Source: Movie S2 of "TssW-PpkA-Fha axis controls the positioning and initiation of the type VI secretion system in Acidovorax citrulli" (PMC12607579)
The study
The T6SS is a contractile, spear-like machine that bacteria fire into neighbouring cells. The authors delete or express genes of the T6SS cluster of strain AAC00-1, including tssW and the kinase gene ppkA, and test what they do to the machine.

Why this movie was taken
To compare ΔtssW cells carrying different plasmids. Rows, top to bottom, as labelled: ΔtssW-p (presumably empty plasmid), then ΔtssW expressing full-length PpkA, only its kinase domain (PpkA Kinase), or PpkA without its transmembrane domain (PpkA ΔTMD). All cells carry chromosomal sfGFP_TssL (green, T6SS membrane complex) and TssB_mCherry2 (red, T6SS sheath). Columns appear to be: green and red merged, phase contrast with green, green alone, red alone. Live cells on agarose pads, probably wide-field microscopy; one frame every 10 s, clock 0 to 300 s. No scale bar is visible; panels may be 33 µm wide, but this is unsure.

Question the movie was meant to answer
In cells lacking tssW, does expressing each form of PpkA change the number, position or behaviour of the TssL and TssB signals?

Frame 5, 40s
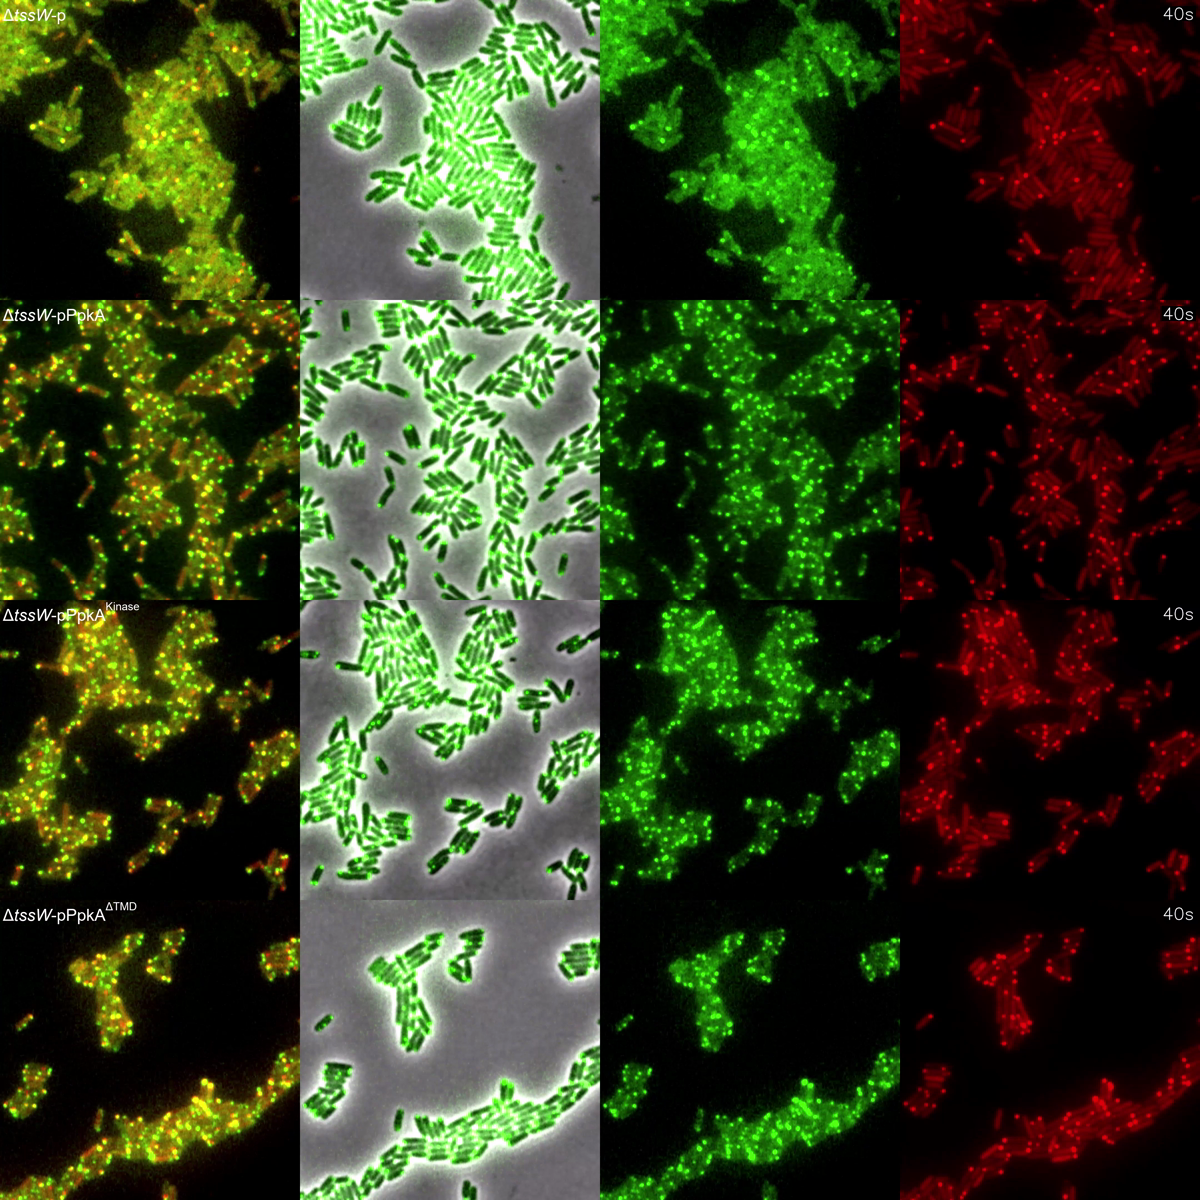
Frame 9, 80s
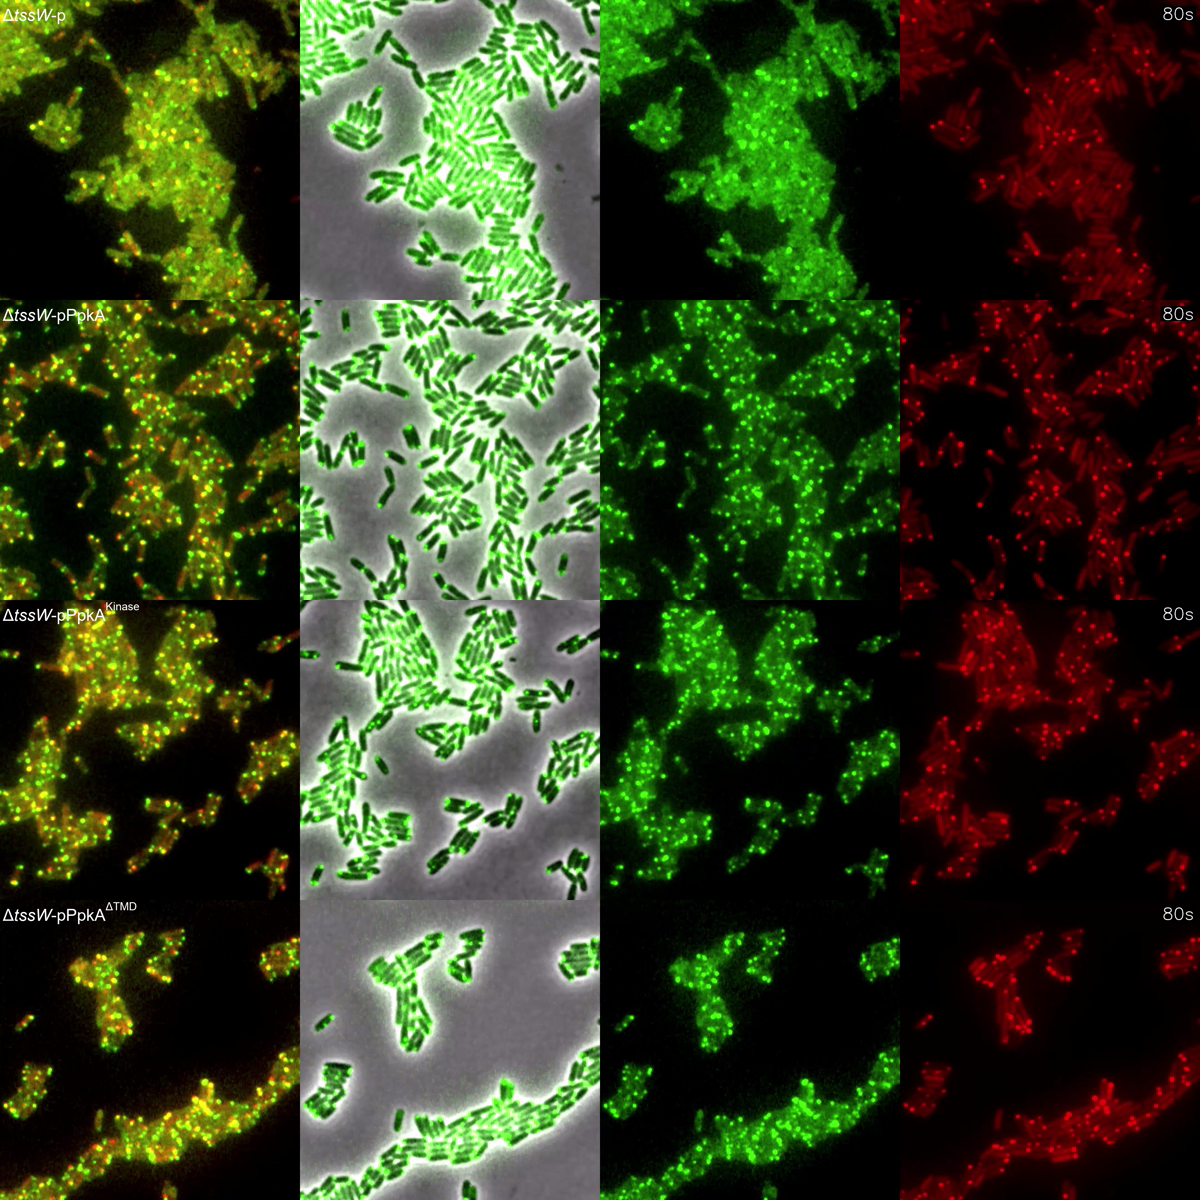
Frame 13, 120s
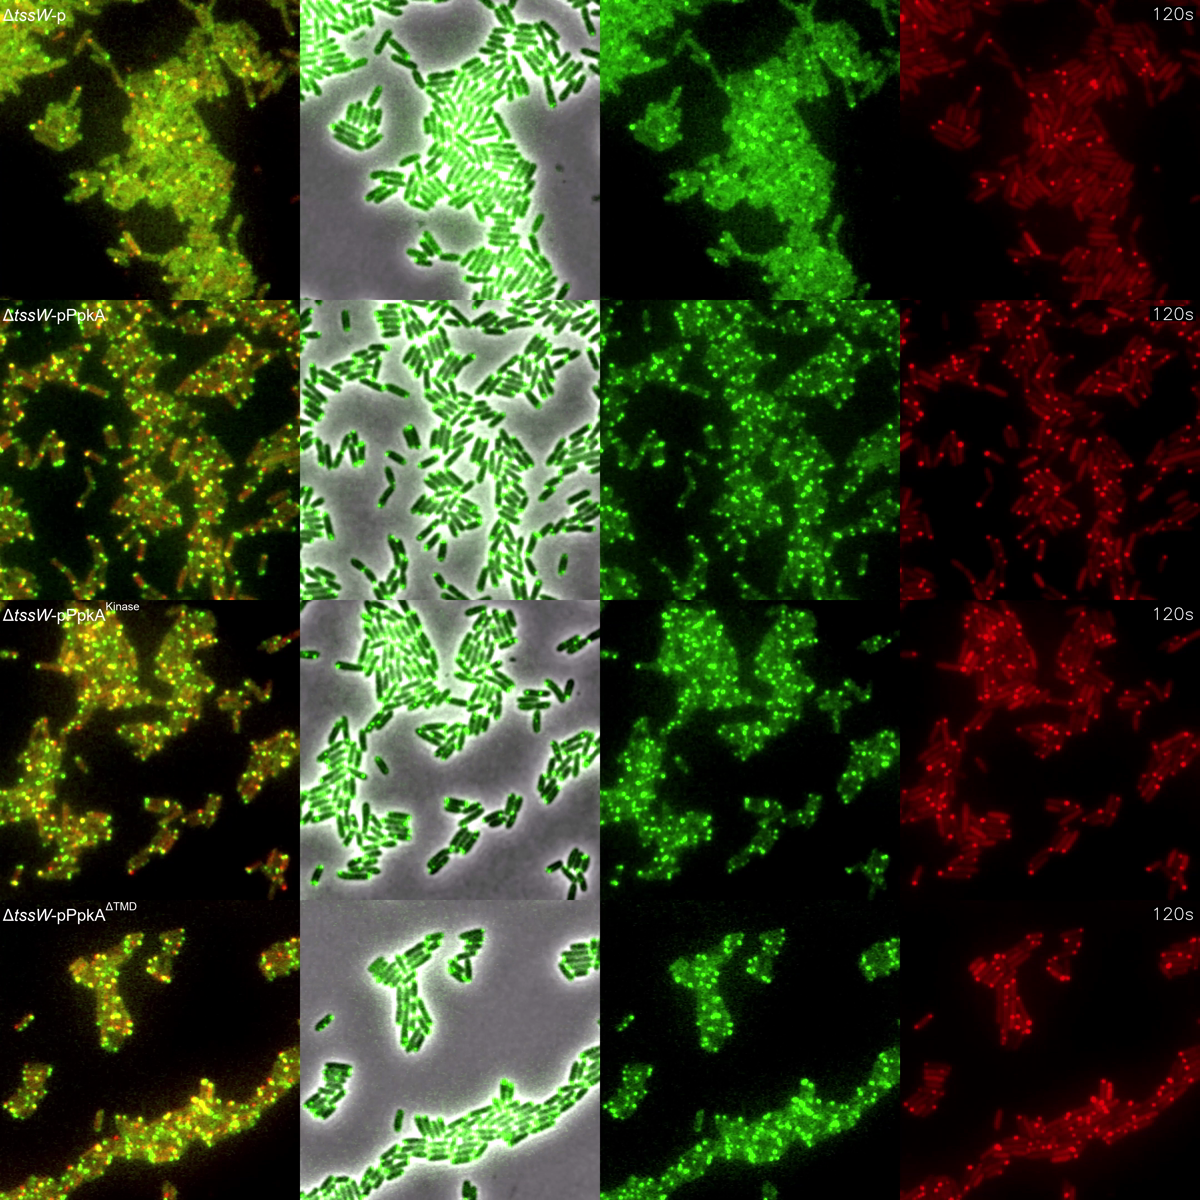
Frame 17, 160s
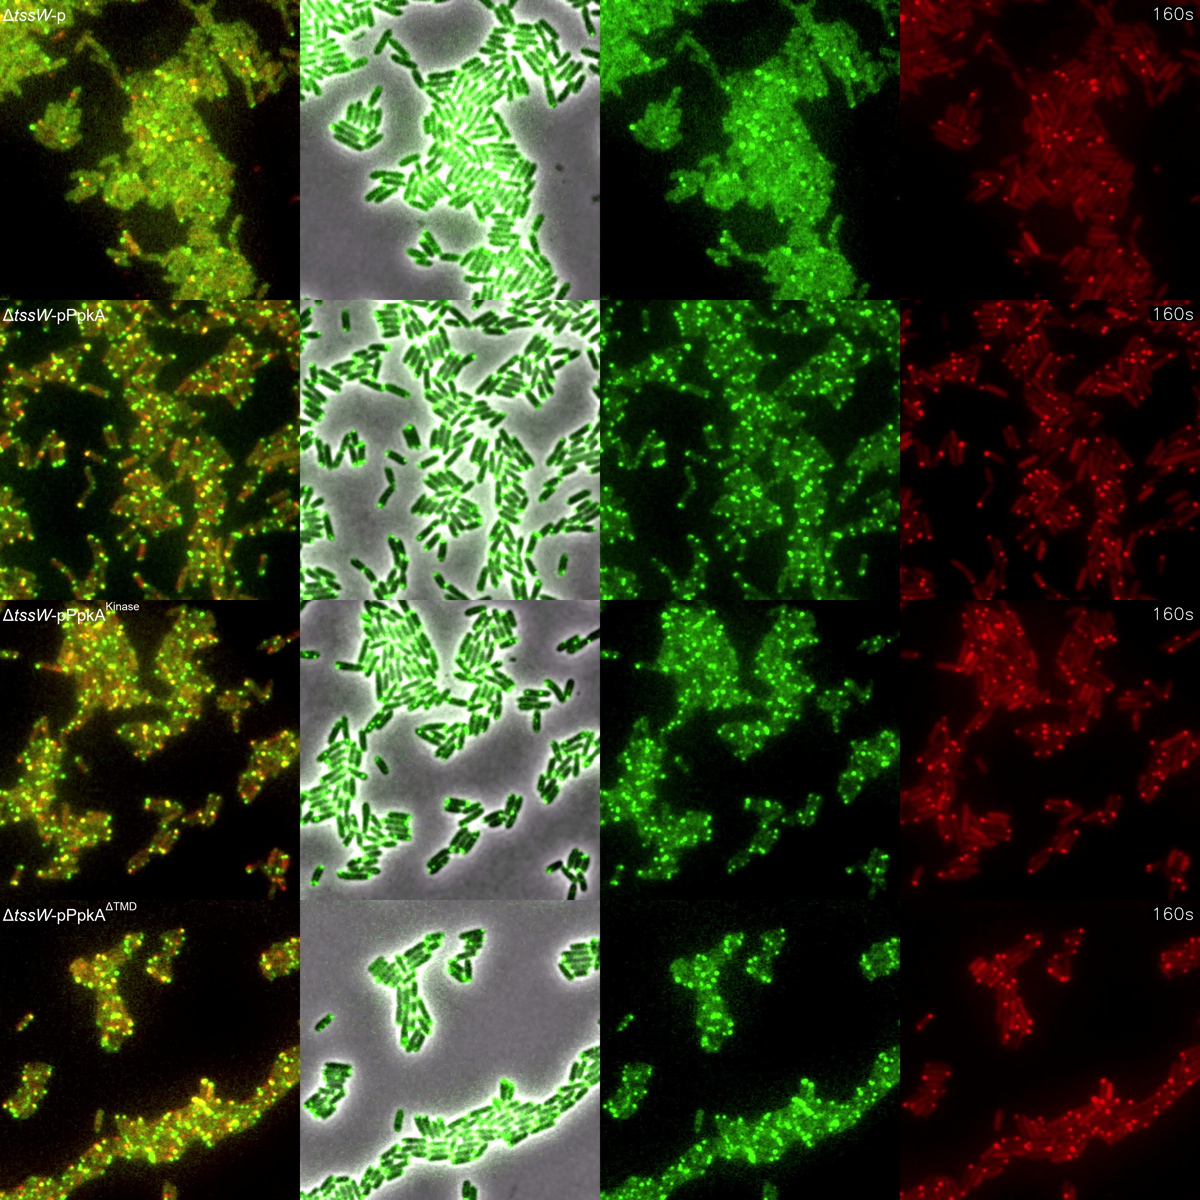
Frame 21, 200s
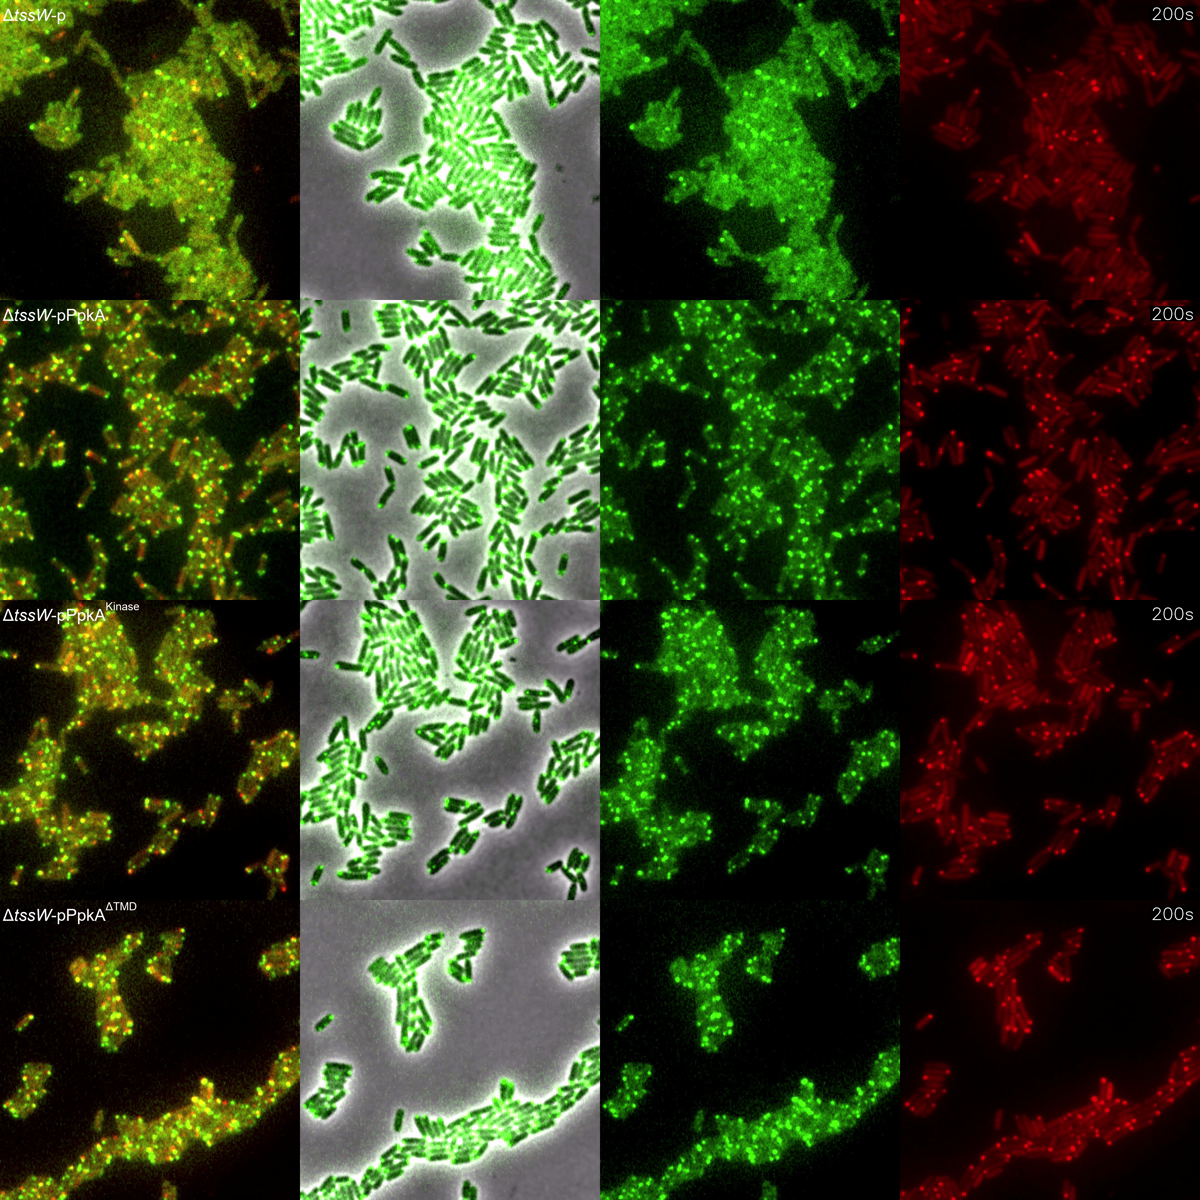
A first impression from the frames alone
TssB gathers into a polar focus within about 10-20 s but returns to the cytoplasm over tens of seconds, with no line-like sheath. Frames: the first cell condenses TssB into a polar focus between 20 and 30 s, holds it for about 130 s, releases it gradually until about 230-240 s as its cytoplasm brightens, and rebuilds it by 280 s. The focus stays a compact spot throughout. Established: in well-studied T6SSs the sheath extends as a line across the cell, contracts in milliseconds and is then recycled by ClpV. Inference: this slow, spot-only cycle could be a short sheath, a contracted sheath that is recycled slowly, many unresolved rounds at one site, or reversible TssB accumulation that never becomes a firing-competent sheath. If it is the last, TssB foci in these strains should not be counted as active machines.

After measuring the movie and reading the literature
Slowly fading sheath spots: probably ordinary recycling
In one of three bacteria traced, the spear's sheath protein gathered into a spot within about 20 seconds and drained back over roughly two minutes; similar spots in normal cells make ordinary assembly and slow recycling the likeliest reading, but firing itself was not seen.

The type VI machine's sheath, made of TssB and TssC, is built, contracts and is recycled. The reader saw TssB gather as a polar spot and drain back, and asked whether such spots are active machines.

The tests that would decide this are missing: no sub-second imaging, no TssB movie of a clpV, baseplate or non-contractile mutant, and no firing readout for a single focus. I could not run them.

The redistribution is real in 1 of 3 isolated cells traced in the full-length PpkA row. TssB is diffuse to 20 s, polar by 30-40 s, bright to about 110 s, gone by 230-260 s and back by 280 s. The two parts of the cell trade signal (r = -0.90) while the total ends about 9% lower. The other two cells form a focus late and do not release it within the movie.

Similar compact spots occur in 3 of 4 other movies opened, including wild type that kills prey. In pooled tracks, rise is 10-20 s and fall 30 s in all eight panels. But the match is not exact: 0 of 2 traced wild-type cells gave a clean single cycle; both flickered, and the traced cell fades far more slowly than the pooled median. So the reader's refutation condition, identical cycles in wild type, is met only in part. Newborn foci are near-round (median ratio 1.22-1.30), though 11-27% are longer.

The paper supports foci needing the T6SS pathway: TssB is diffuse without PpkA or its kinase activity, and Fha expression nearly removes bright foci and impairs killing. PpkA restores foci and Hcp secretion in dtssW. Against a simple count of active machines, wild type expressing PpkA keeps its TssB foci but kills less. An accumulation that fails after recruitment is not excluded.

My best reading (about 70%) is a short sheath, assembled and contracted within a frame or two, then slowly recycled. This was one of the reader's own options. Only gathering and return are seen; contraction, ClpV and firing are inferred. Repeated rounds (13%) and non-firing accumulation (10%) remain.

The kinetics resemble Pseudomonas TssB (21 s up, 123 s down) and Francisella's polar sheath. The source paper already measures focus persistence. What is left as new is one single-cell trace. A possible lead, long-lived foci in dtssW despite restored secretion, depends on a minimum-length filter and one field per strain, and other measures do not support it.

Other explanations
1) Repeated unresolved rounds at one site: about 13%. For: site reuse, flicker in 2 of 2 traced S3 WT cells. Against: mostly monotonic fade in the traced cell.
2) Reversible TssB accumulation that does not become a firing-competent sheath: about 10%. For: no line seen, low Hcp in dtssW-p, foci-killing mismatch in WT + PpkA. Against: WT kills and shows similar compact foci; Hcp and foci recover together. dppkA and Fha expression do not settle it, because they may block recruitment before sheath assembly; a failure after recruitment is untested.
3) Stable extended short sheath: about 4%. A firing loss should be abrupt, whereas here TssB drains gradually; not directly tested.
4) Imaging artefact: about 1% for the traced cell, given r = -0.90 and near-constant total.
Other: about 2%. All probabilities are judgements.

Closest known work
Nearest: PMC6657622 (passages opened): P. aeruginosa TssB-GFP assembles in 21 +/- 3 s, disassembles over 123 +/- 24 s. Same: fast rise, slow loss, similar duration. Differs: visible rods, plasmid-borne fusion that compromised prey killing, so kinetics alone do not prove delivery. PMC5481754 (passages opened): F. novicida polar sheath extends over 30-120 s, contracts, then disassembles over about 2-3 min with similar whole-cell fluorescence; ClpB needed. Differs: resolved extension, ClpB. Its dclpB pdpB cells show some non-dynamic foci without a functional T6SS, so a focus alone is not proof. Search abstracts only: PMC4239648 (ClpV disassembles contracted sheath), PMC7545191 (long pole-to-pole non-contractile sheaths in V. cholerae). PMC10989746 opened by word search, no TssB dynamics found. Left as new: one single-cell trace in A. citrulli showing TssB leaving and re-entering the cytoplasm.

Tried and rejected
Complete tracks: median life 40-50 s in all 8 panels, no dtssW effect; biased by censoring and fragmentation. Survival without minimum length: medians 30-50 s, no clear dtssW effect; with >=3 frames, 90 s WT against 140 s dtssW in S1, chosen after seeing the data. Foci present at 0 s, still there at 100 s: S1 WT 34%, S1 dtssW 60%, but dtssW-p 36% and WT-PpkA 58%, so the genotype effect is inconsistent. Single-cell moments for cells a and b failed (masking). Relative-threshold count failed its negative control (160 foci per frame in S4), so the tracking threshold of checks, also relative, may include some cell-body detections. The a check gallery has 2 of 8 S1 rows caused by the moving clock label, so some false tracks remain in the pooled numbers. Two S3 WT cells: focus-body r = -0.41 and -0.30, against -0.70 by the same measure in the traced cell. WT + PpkA foci are elongated at all ages (20-29% above 1.5), with no birth-specific signal.

